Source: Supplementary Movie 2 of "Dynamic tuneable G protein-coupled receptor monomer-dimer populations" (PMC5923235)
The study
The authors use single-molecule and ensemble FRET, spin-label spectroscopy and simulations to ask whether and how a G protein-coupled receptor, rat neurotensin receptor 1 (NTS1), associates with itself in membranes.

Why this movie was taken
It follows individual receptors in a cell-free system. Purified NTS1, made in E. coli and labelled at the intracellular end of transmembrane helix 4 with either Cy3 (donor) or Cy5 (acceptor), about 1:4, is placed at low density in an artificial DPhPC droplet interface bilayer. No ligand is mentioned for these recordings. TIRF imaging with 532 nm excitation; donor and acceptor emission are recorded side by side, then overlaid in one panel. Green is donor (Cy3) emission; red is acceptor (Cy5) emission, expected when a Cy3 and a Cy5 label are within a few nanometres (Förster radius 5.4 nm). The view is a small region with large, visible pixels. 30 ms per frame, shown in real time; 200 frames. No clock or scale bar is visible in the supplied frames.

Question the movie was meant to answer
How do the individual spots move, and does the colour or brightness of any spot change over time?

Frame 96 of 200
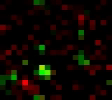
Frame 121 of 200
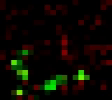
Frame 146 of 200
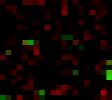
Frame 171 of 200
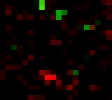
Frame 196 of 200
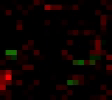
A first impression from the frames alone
Donor-to-acceptor switch at one site, with acceptor emission appearing first at its rim. Seen: at frame 137 acceptor emission lies along the upper rim of a bright compact donor group. By 143 the donor emission has collapsed, an acceptor-rich spot sits at that site, and a weaker donor lies just above it. The notes record donor falling to about a third and acceptor rising about fourfold over 141-143. Known: donor loss with acceptor gain is the signature of FRET starting. Inference: a nearly dark Cy5 receptor may have docked on one receptor of the group, passing through a short encounter phase (the rim flash) before stable transfer. Alternatively, an existing pair was unmasked when its donor neighbour bleached or left. If the first reading holds, the earlier flash could be a failed or weak first contact.

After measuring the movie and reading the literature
Red flashes beside a fading green receptor group
In one event, a red energy-transfer signal beside a bright group of green receptors flashes, fades, returns as the green disperses, and returns again close by, which fits one flickering receptor pair better than a new docking step, although the pair's identity and the cause of the flicker could not be tested.

What could not be tested comes first. Without direct Cy5 excitation, raw counts or identity tracking through a crowd, this file cannot say whether a new receptor docked at this site. My one kinetic test, anticorrelation of green and red, came out against a clean switch (+0.18, +0.09, +0.03 in three apertures), but it scarcely detects the authors' own published event either.

The first reader saw red at the rim of a green group at frame 137, then a green-to-red switch by 143. Part of this is there. In a small aperture green falls from 388 to 25 over frames 140-143 while red rises from 128 to 413. The quoted fold changes depend on the aperture. The rim at 137 taken alone is not above noise; in frames 136-145, 4 of 10 exceed the 95th percentile of empty-window maxima and 2 of 10 the 99th.

Three seen facts change the reading. At 138 the red is about as bright as at 142-144 and has green in the same pixels. Red and green rise together at 141 and 144. Red fades at 146-148 and returns at 149-154 about two pixels away.

The account I favour, for this one event, is a single flickering Cy3-Cy5 pair beside Cy3-only receptors that leave or bleach (about 0.55). That the spots are one pair is inferred from closeness and the paper's diffusion constant. Against it: background detections within three pixels occur in 3-12.5% of frames by threshold, my tracker did not join the runs, and green does not recover during the lapse. Interface movement and dye blinking are not separable.

Reappearance near a recent acceptor is raised in 2 of 3 other movies: Movie 1 (170 tracks, 36-42% against 13%) and Movie 3 (17 tracks). Movie 5 does not support it at the stricter threshold. In Movie 1 it is nearly equal before starts and after ends, so it does not mark first contact. In the main movie, with 16 tracks, it was commoner before starts (67% against 25-38%), which favours the first reader; the difference shrinks at the stricter threshold.

The paper shows another switch from this movie, frames 61-66, as Fig. 1e. Supplementary Fig. 9 plots flash, lapse and return in 3 of 6 panels, and the text reads fluctuation within dimers as interconverting interfaces. Figs 2, 3, 5 and 6 and several supplementary figures were not viewed.

The event is probably real, ordinary, and of a kind already plotted in the paper. Nothing new in kind is left.

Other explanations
1. Fresh docking at 141-142 with the 137-138 flash a separate failed first contact (the first reader's idea): about 0.15. For: acceptor is low at 130-133 and at 140, and in this movie precursor detections before track starts reach 67% against 25-38% after ends at the looser threshold (16 tracks). Against: the flash is as bright as the later state, carries donor, recurs at the same place three frames later; no clean anticorrelation (weak test); in Movie 1 (170 tracks) precursors are hardly commoner than after-flashes.
2. Unrelated acceptor spots or chance overlap: about 0.2. For: measured background coincidence of 3-12.5% per frame and event selection. Against: two consecutive-frame runs above noise, 142-144 and 149-154.
3. Noise or codec: about 0.1 for the whole event; frame 137 alone does not exceed noise.
Within the best explanation and not separable: (a) the dimer formed at about 136-138, or pre-existed in a low-FRET or dark state; (b) distance change or dye photophysics. Cy5 dark states are documented, but the isomerisation in PMC9916991 relaxes in 0.6 us and would average out in 30 ms, so a slower dark state would be needed.
Checked and unlikely (together under 0.05): donor bleed-through and direct Cy5 excitation, stated undetectable; typical donor spots carry median red of 85-112 per 2x2 against 26-48 in empty areas, so some excess red on donor spots does exist. Whole-pixel misregistration: zero-offset peak in this movie; sub-pixel offsets remain possible, and Movie 3 has its weak peak (0.055) at one pixel vertically.

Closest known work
Nearest: PMC5923235, the source (opened). Same receptor, method and behaviour, including flash-then-return in 3 of 6 panels of Supplementary Fig. 9. Differs: this event is not shown and no encounter phase is named in what I read.
PMC5913388 (opened in passages): D2 receptor transient homodimers of 68 ms by same-colour co-localisation in cells; no FRET.
PMC12824565 (opened in passages): smFRET tracking of MET dimers in living cells, accepting only anticorrelated, one-step traces; this event would not meet that rule.
PMC9916991 (opened in passages): Cy5 photo-isomerisation and dark states, free dye, sub-microsecond.
Seen only as search results, not opened: PMC4643199, PMC5018964, PMC8629795.
Left as new: only this single unplotted instance. No new kind of behaviour is shown.

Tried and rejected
Anticorrelation in 3x3, 5x5 and 7x7 apertures: absent, but the positive control is weak too (+0.48 wide, -0.22 tight).
Whole-pixel misregistration as the cause of the rim: zero-offset peak in this movie; Movie 3 peaks weakly one pixel off.
Bleed-through: cannot explain values of 580, though donor spots do carry slightly more red than empty areas.
Precursor flashes being special to starts: not supported in Movie 1 (170 tracks) but, at the looser threshold, suggested in the main movie (16 tracks; 67% before against 25-38% after), so undecided there.
A first null using random positions and pooled frames was too loose and was replaced by same place at distant times. That null still does not remove missed detections inside a track.
Counting receptors by brightness: not possible, donor display clips and isolated spots range from 82 (5th percentile) to 1102 (95th).
Following the red spot after 157: identity ambiguous, no claim.

